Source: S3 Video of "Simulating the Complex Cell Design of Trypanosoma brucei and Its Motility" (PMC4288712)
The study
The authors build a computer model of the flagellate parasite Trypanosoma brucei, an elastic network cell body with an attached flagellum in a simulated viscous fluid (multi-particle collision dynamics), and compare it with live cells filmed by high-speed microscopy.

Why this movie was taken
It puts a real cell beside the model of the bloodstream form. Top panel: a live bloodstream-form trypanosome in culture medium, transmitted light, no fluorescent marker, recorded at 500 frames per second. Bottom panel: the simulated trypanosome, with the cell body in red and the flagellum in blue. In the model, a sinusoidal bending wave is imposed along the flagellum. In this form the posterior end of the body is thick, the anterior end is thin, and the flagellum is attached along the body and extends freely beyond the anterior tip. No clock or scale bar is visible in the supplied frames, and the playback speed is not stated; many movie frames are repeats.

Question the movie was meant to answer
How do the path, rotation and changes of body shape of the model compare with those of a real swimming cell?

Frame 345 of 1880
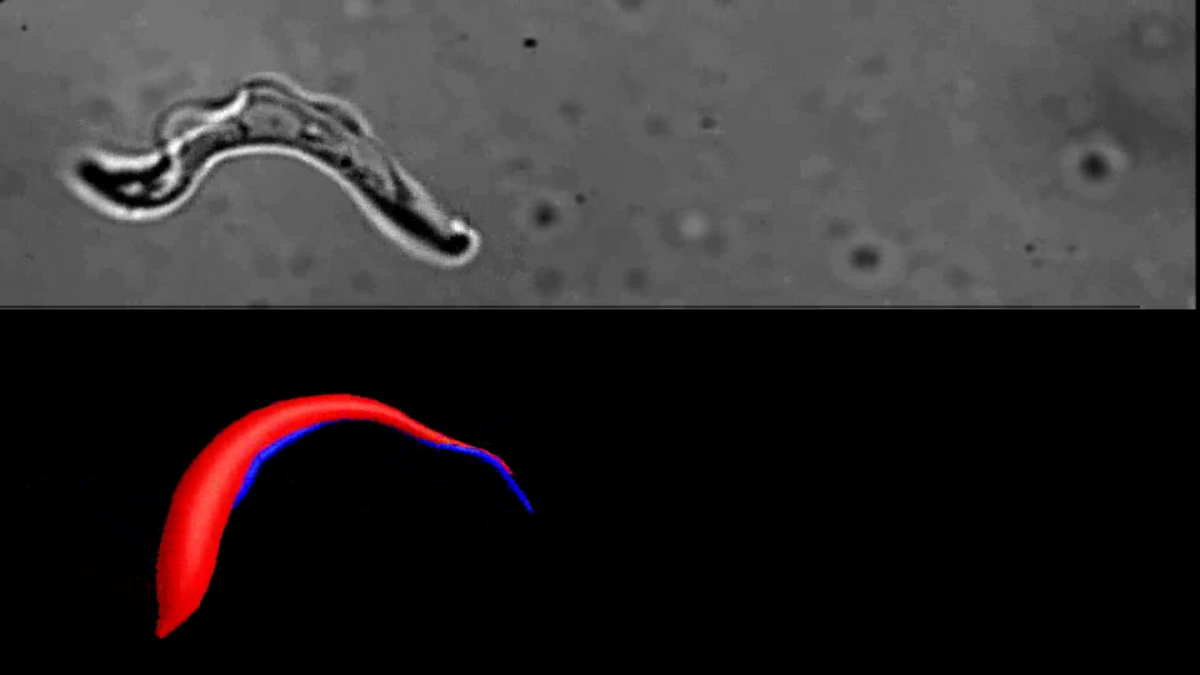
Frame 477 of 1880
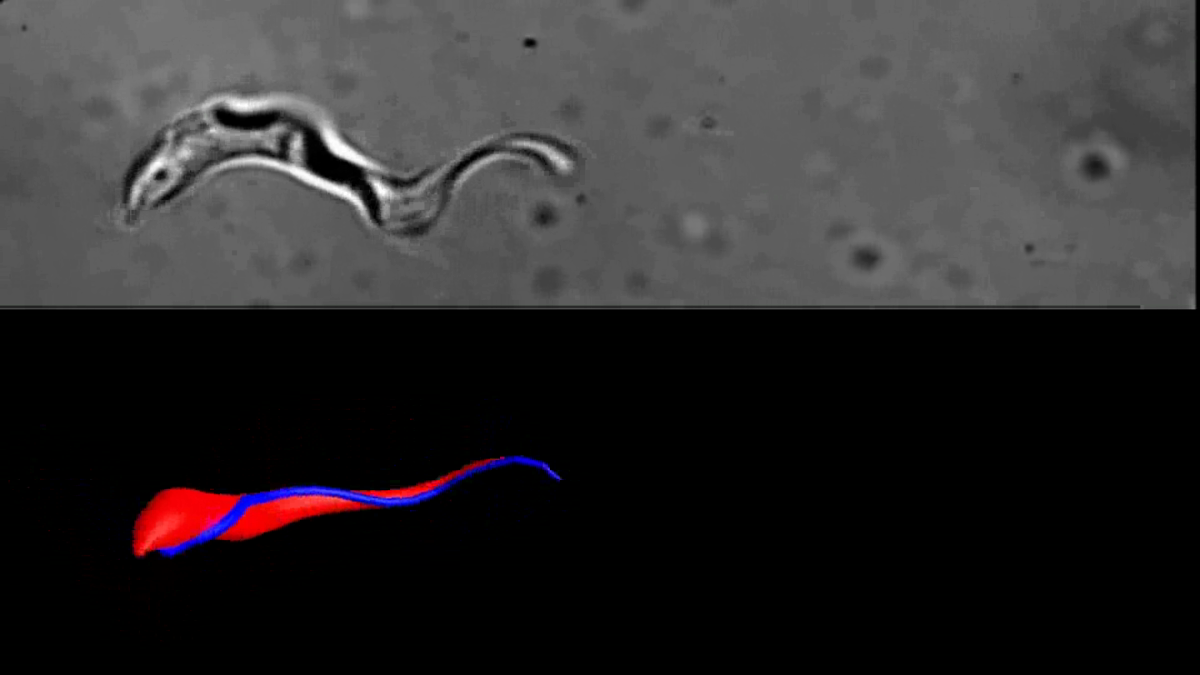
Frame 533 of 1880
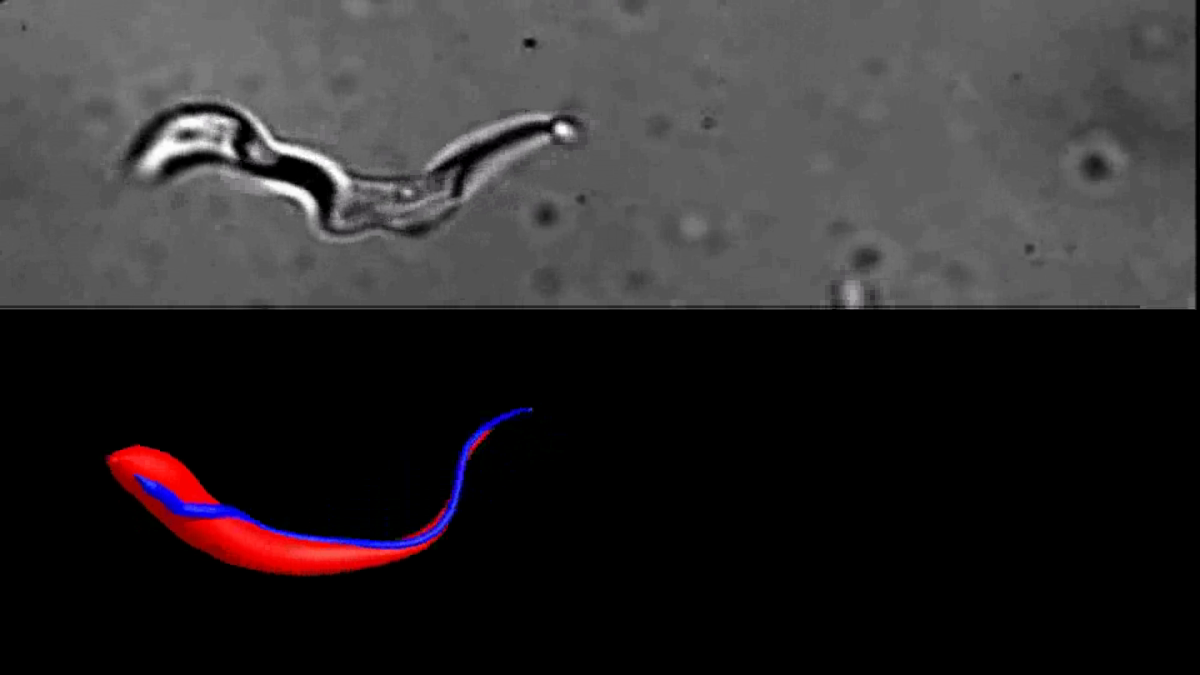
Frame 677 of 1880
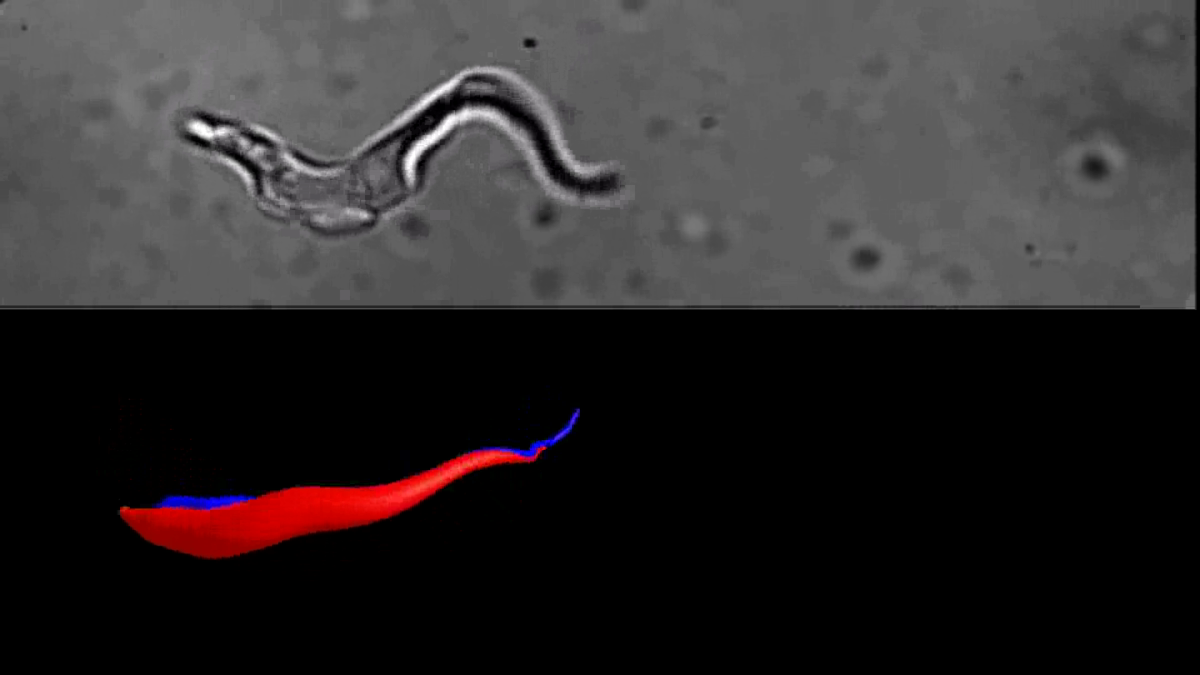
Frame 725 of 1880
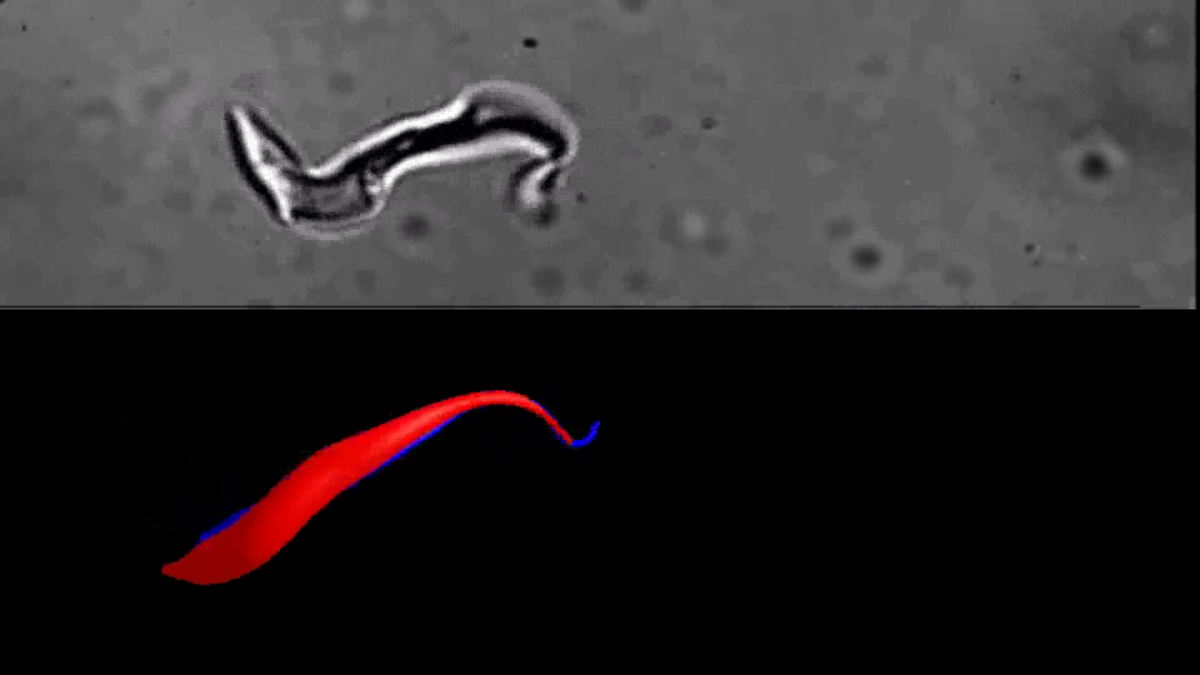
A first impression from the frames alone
The likely flagellum lies on the outside of the live body's arch, but on the inside of the model's bow. Whenever the live body arches deeply, a fine rippled line or ridge runs along the convex edge and partly stands off it (frames 345, 590, 677, 1673, 1823, 1877). In the model's deep bows the flagellum sits on the concave edge (frames 322, 345, 590, 805, 965, 1341, 1555, 1769). If the live line is the attached flagellum, the slow body curvature has the opposite sense relative to the flagellum in cell and model. That would be a specific mechanical mismatch that similar outlines hide. It could mean a different rest curvature, a different flagellum-to-body length ratio, or a different prestress in the attachment zone. Seeing both features is fairly secure; identifying the live line as the flagellum is inference, because a membrane fold or a defocus fringe could look similar.

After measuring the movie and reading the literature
Model trypanosome bows the opposite way from cells
In the filmed trypanosome the attached flagellum very probably runs along the outer side of the bent body, as an earlier paper states for real cells, whereas in the matching simulation it sits on the inner side, a difference we did not find discussed in print.

A bloodstream trypanosome carries its flagellum along its body, and both cell and model rotate as bent, bow-like swimmers. Which side of the bow does the flagellum take?

First, the limits. No flagellum is labelled in this movie, and my automated tests on the live cell did not settle the side. Outline roughness was unrelated to the bow, intensity variation was higher on the concave edge, and speed did not discriminate. A post hoc fringe test favoured the expected side clearly in only 4 of 9 arches, with one arch against. The live half rests on the eye, on labelled fixed cells and on print.

The model half is measured. In the most strongly bowed frames of S3 the flagellum is on the inner side in 116 of 118, and in S2 in 86 of 92. By eye the models in S4 and S8 agree.

In the live cell, 6 of 6 enlarged windows show a smooth inner edge and a scalloped line on the outer edge. The line changes image side as the cell turns, staying outside the arch, and runs into the thin anterior flagellum. One feature on it travels posteriorly. The S4 transmitted-light cell has a similar outer crest.

Labelled cells support the identity. Traced flagella pass the outer corner of the bend in two of three fixed S1 cells; the third is mixed. Fig 1D-E shows the flagellum over the crest of an arch. An earlier paper states that after its half-turn the flagellum follows the convex side of the cell (PMC3499580). So the live half is already known.

What may be new is the opposite sign in this model. In the passages read, the source paper does not mention it; it says conformations match and blames slightly lower model flexibility for differences. The 2025 model reports a banana-like bend, mentions flagellar contraction and claims agreement with images. I found no paper noting the reversal, though I read these by keyword and did not see their movies.

The cause is untested. A plausible one is that a beating flagellum of fixed length shortens end to end and pulls its side of a straight-resting body inwards. A real cell bent the other way would need resting curvature, a longer flagellum or attachment prestress. Part of the difference may be regional, because the model bows as a whole and the live cell in mid-body. The claim covers this one model and the few cells counted.

Decisive test: two-colour 3D imaging of flagellum and membrane, with signed curvature along the attachment line, then the same measure in the model with altered rest curvature and flagellar length.

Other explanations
1. Membrane fold or defocus fringe, not flagellum (about 10%). For: transmitted light; line polarity flips along its length; automated tests did not single out the edge. Against: smooth opposite edge in the same frame, continuity with the anterior flagellum, labelled cells and the published statement.
2. Projection: flagellum mainly on a face, so the sign is not truly opposite (about 15%). For: single view; third S1 cell's flagellum moves between edges. Against: the line is convex on both image sides over successive half-turns. A partly sideways position is not excluded.
3. Different body regions compared, as a contribution (about 30%, not exclusive of the main reading). For: the live posterior often bends oppositely to the mid-body, while the model bows as a whole. Against: the model flagellum is concave in the mid-body window too.
4. The source's stated reason, slightly lower model flexibility, as sole cause (about 10%). Stiffness alone would be expected to change the size of a bow, not its sign; inference, not simulated here.
5. Display mirroring: excluded, since convex against concave survives mirroring.

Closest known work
Nearest: PMC3499580 (Heddergott 2012, opened with keyword passages) states that after the half-turn the flagellum follows the convex side of the cell surface; its Video S2 legend repeats it. The live half is therefore known. What is left as new is only the opposite sign in the 2015 model, measured here.
PMC12136433 (2025 model, opened): tangential beating gives a banana-like bend said to agree with experimental images, with flagellar contraction mentioned; bent and straight rest shapes tested. The passages read do not state the flagellum's side or a mismatch; its figures and movies were not viewed.
PMC6737910 (opened): 3D mid-cell bend in tumbling procyclic cells; no convex or concave statement found.
PMC5308837 (opened) and PMC4752354 (opened): chiral shape, species morphology; no such statement in matched passages.
PMC3250385 (search result only): paraflagellar rod as a spring.

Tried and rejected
Outline roughness: no relation; the mask follows the halo. Edge intensity variation: went the other way, higher on the concave edge, probably because of its bright fringe (inference). Edge-band speed: no useful difference. Midline brightness at bow reversals: positive at 4 of 5 down-to-up and negative at 3 of 4 up-to-down crossings, but confounded by body defocus and not decisive on side. Fringe smoothness: partly agrees, chosen after looking; one arch went the other way. S5 tumbling: two wave directions, not scored. S4 fluorescent cell: flagellum not resolved at the display scaling used.

